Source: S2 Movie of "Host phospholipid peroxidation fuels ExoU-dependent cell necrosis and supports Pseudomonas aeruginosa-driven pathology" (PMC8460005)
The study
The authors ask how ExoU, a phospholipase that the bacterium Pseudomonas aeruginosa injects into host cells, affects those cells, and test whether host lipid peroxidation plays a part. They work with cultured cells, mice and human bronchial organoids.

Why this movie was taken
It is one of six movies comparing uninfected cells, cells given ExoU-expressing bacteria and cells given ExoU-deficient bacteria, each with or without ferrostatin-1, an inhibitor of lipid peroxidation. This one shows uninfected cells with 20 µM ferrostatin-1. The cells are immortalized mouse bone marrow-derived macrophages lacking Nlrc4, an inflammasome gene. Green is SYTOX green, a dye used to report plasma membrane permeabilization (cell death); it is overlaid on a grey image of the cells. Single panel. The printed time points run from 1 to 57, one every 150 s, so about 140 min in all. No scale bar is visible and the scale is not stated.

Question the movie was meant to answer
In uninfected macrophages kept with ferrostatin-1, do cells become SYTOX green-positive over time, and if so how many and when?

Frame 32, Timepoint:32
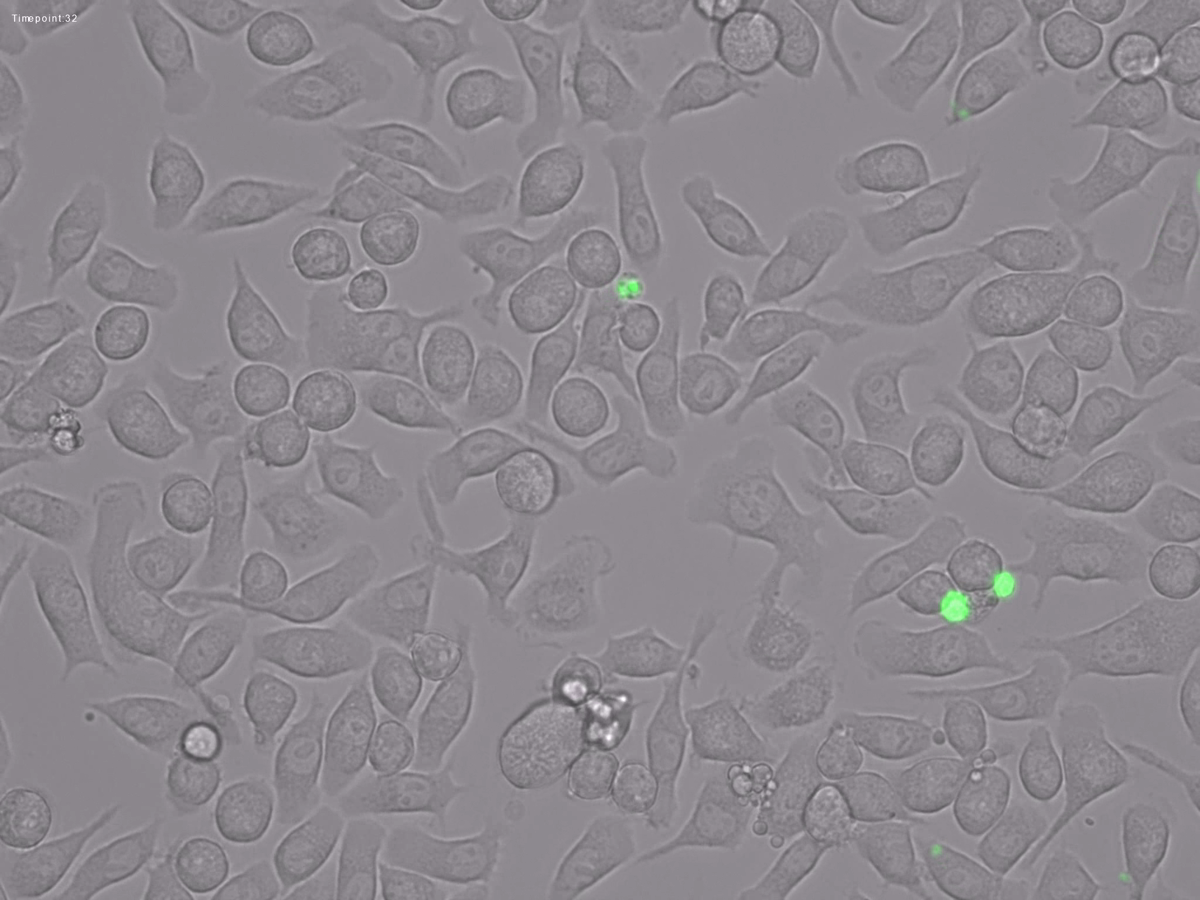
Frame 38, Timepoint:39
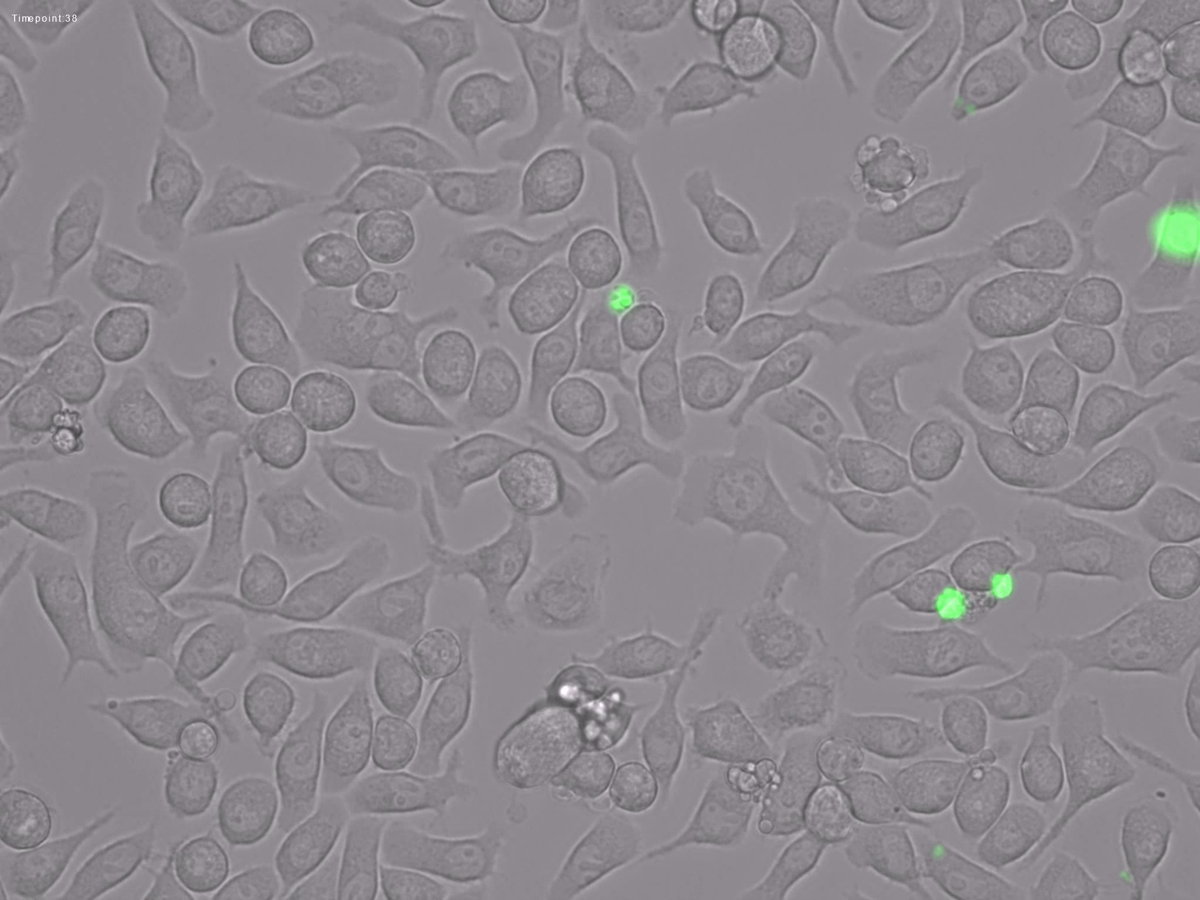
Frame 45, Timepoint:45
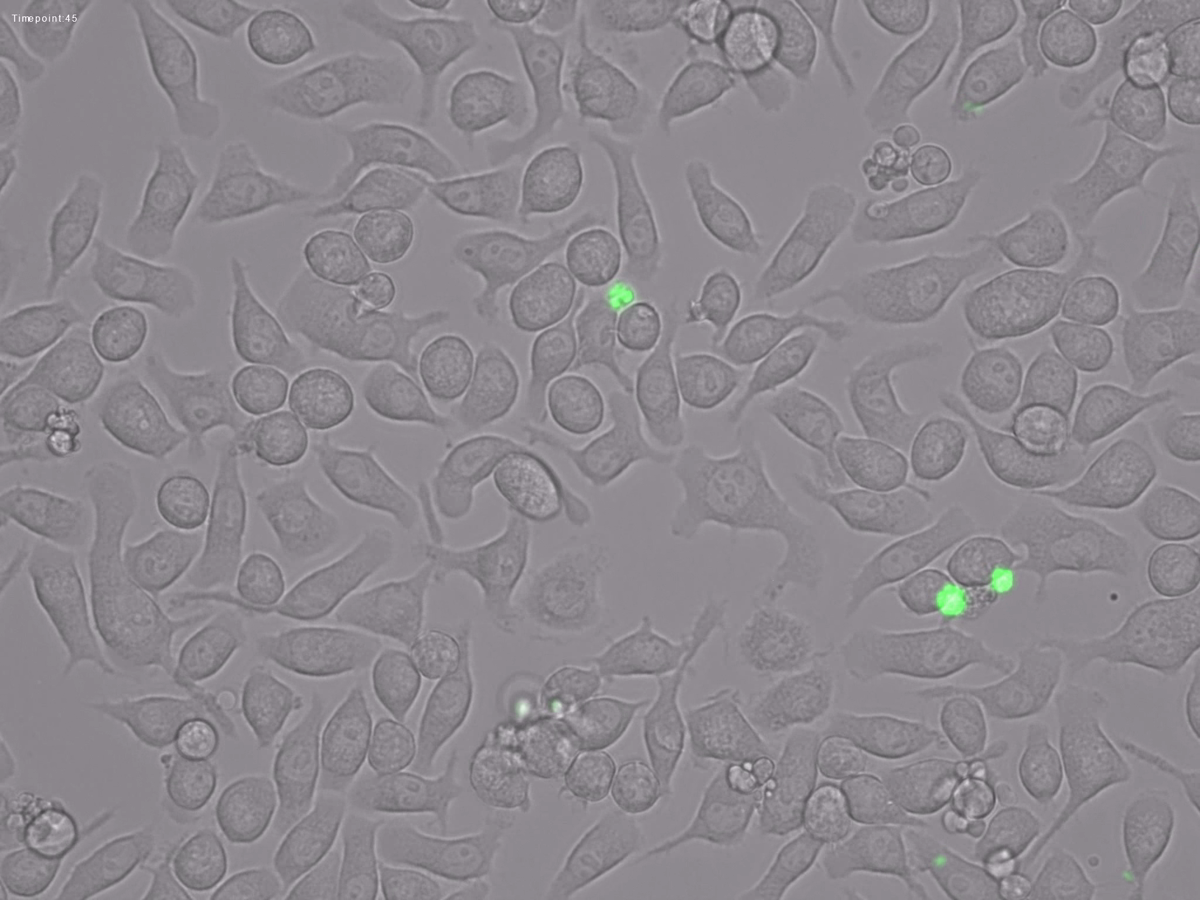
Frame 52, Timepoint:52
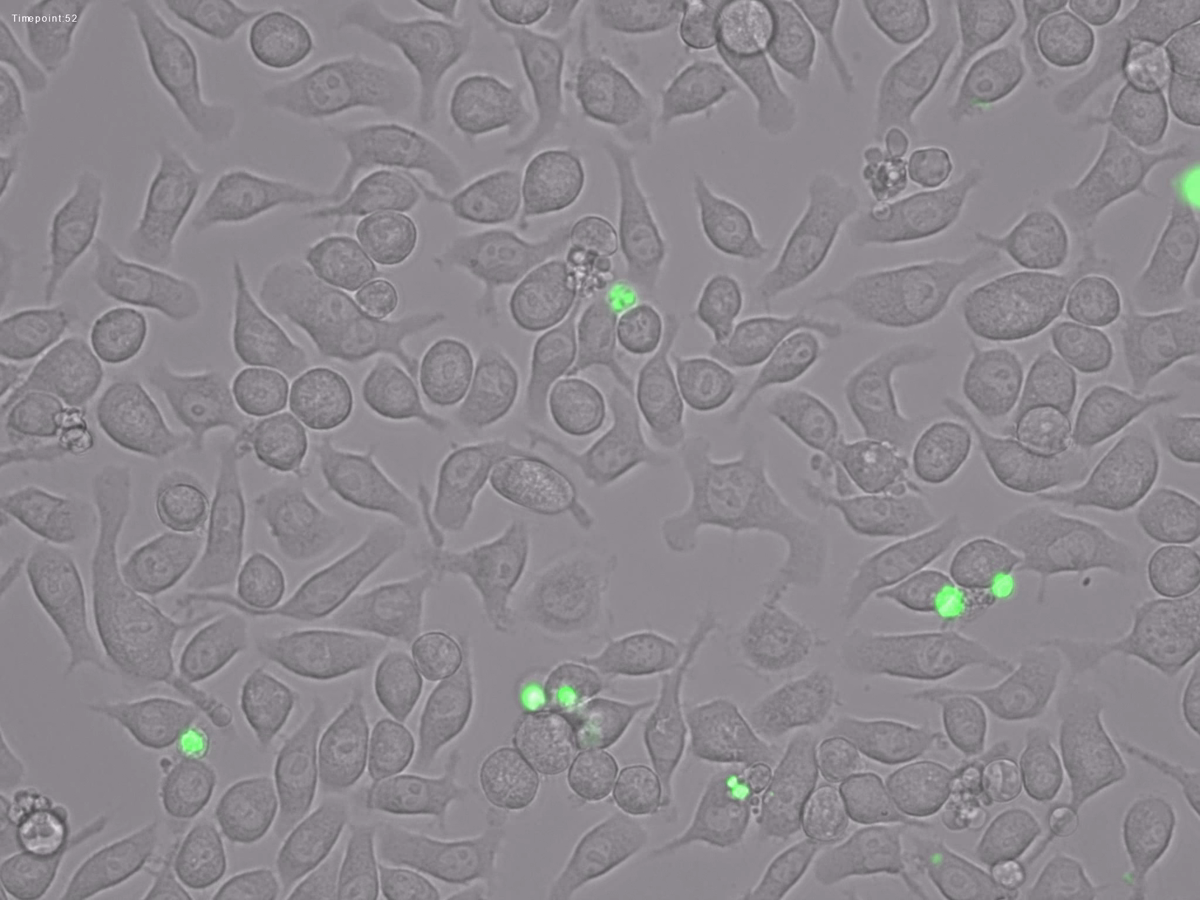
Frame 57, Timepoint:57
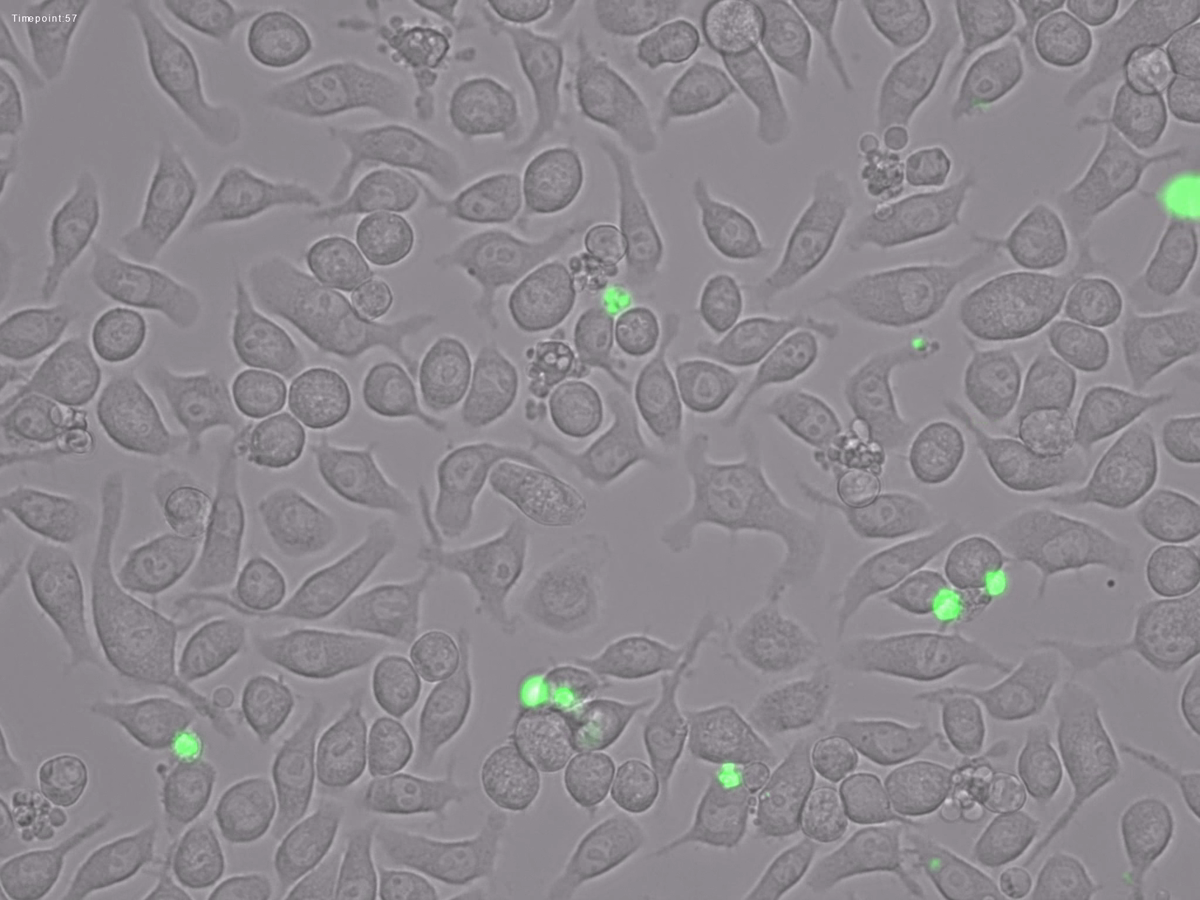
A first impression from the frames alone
Apoptosis-like collapse starts abruptly after about 92 min in unrelated cells, near the same clock time as in the untreated movie. Seen: full-sized macrophages crawl and round reversibly through timepoint 37. At least seven then collapse into blebs and spheres between about timepoints 38 and 57, at widely separated places, all dye-negative. The earlier notes record the untreated movie S1 starting the same way at timepoints 38-40. Inference: a shared onset after a long quiet period suggests a common trigger with a fixed delay (light dose, SYTOX addition, medium change, temperature or CO2 drift) rather than random turnover. Ferrostatin-1 is unlikely to be the cause, and the trigger probably does not need lipid peroxidation. It would also act in the infected arms, where it could be mistaken for part of the infection response. With few events, chance clustering remains possible.

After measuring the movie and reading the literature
Late apoptosis-like death in uninfected macrophages, without shared onset
Seven uninfected macrophages in the ferrostatin-1 movie burst into dye-negative bubbles, all after about 92 minutes, but similar deaths begin at about 47 to 80 minutes in four other wells, so there is no single shared starting time.

What the files cannot test comes first: no caspase reporter, no unilluminated or unchanged-medium field, and one field per condition. The cause of the deaths is therefore untested, and apoptosis is inferred from form.

In the movie of uninfected macrophages with ferrostatin-1, seven full-sized cells in separate places break up into blebs and spheres. First blebbed time points are 38, 39, 44, about 50, 52, 55 and 56. Each change takes one to two frames. None of the seven takes up SYTOX before the movie ends, though the latest are followed for only two or three frames. I saw none earlier, by eye or in the detector hits I viewed; the detector recovered all seven known events. There is no splice or focus jump. One correction: the central giant-cell cluster is mainly movement over an old corpse.

A shared onset at 38-40 is not supported. The untreated movie has collapses at 23 and 30, then 38, 40, 41, 44 and 52. The first clear collapses in the infected movies are at 20, 31 and 33; ExoU-deficient bacteria with ferrostatin-1 gave none that I could time. So 0 of 4 other movies with such events start at 38-40. The two uninfected wells, seven events each, are not distinguishable in timing (p = 0.11), but that test is weak. Against my reading, S2 still starts later than expected: P = 0.016 under a steadily rising rate and 0.011 under an even rate from time point 20.

A weaker pattern survives. Of 23 events in five fields, none falls in the first 19 time points, 10 in the next 19 and 13 in the last 19. An even rate would give that early gap about once in 10,000, though the cut was chosen after looking, one scorer made the calls, and S1 alone fits an even rate (p = 0.19). Corpses at frame 1 show that death preceded imaging. Medium change, dye, light and temperature share one clock (Methods). Ferrostatin-1 gives no visible protection (7 with, 7 without, not normalised to cell number).

The paper does not count these cells; its dye plot shows uninfected wells flat to 240 min. In one infected well a cell collapsed at 20 and turned green only around 57, as slow secondary necrosis would. Delayed light-induced death is already described (PMC8718804). What is left as new is a small set of event times in control wells: a modest caution about the assay.

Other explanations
1) Common trigger with a fixed delay near 92 min (first reader). For: 7 of 7 in S2 and 5 of 7 in S1 fall at or after tp38; S2 is improbable under both simpler rate models (P about 0.01). Against: S1 at 23 and 30, S4 at 20 and 33, S3 at 31 and 36, S5 at 33. About 7%.
2) Common trigger with a graded lag of about 50 min from the start of imaging or medium change. For: 0 of 23 events before tp20 (even-rate chance about 1e-4; 0 of 14 uninfected, 0.004). Against: cut chosen after looking, infected arms pooled, one scorer, pre-imaging corpses. About 20%. Decisive tests (unilluminated field, no medium change, replicate fields) cannot be run on these files.
3) Constant random turnover. For: S1 alone p = 0.19. Against: S2 p = 0.002; S1+S2 p = 0.0007. About 10%.
4) Ferrostatin-1 effect. Against: 7 events with it, 7 without. Not normalised to cell number, and one field each, so a modest effect is not excluded. About 2%.
5) Image artefact. Against: stable frames, persistent single-cell changes. Under 1%.

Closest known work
Nearest opened: PMC8718804 (passages), blue-light phototoxicity in PC3 cells; its model includes immediate or delayed cell death, and it names apoptosis as a frequent result of excess ROS. Same: possible delayed death under imaging light. Differs: controlled light dose, motility readout, other cells.
PMC11567556 (passages): light-dose-dependent progression toward cell death in enteroids, blebbing named as a usual sign. Differs: organoids, mRNA readout, dose controls.
PMC8720079, PMC12697764 (openings only): apoptosis proceeding to secondary necrosis under defined inducers; compare the S4 cell that collapses at tp20 and turns green only around tp57.
PMC3245220, PMC4082241 (openings only): M-CSF supports mononuclear phagocyte survival.
Left as new: only the event times in these control wells. I found no paper with such times for untreated iBMDM; the search was short.

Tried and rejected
One S4 body at tp45 (704,455) was in my first pooled list of 24; it is probably the corpse of the tp33 cell drifting through, so I dropped it: 23 events, 0/10/13 by thirds. The pooled KS p values in a check (0.0002 for an even rate; 0.28 for an even rate after tp20) still include it and were not rerun. Among the 14 uninfected events alone, the even rate after tp20 gives p = 0.055.
Low-threshold texture counting did not separate corpses from rounded cells. Two S5 cells at tp23-25 looked like collapses but recovered or divided; S1 bodies at (870,350) and (780,290) are drifting debris; S1 (610,140) is an already rounded cell turning green. S6 candidates were too ambiguous to time. Splices, focus and background steps: none.

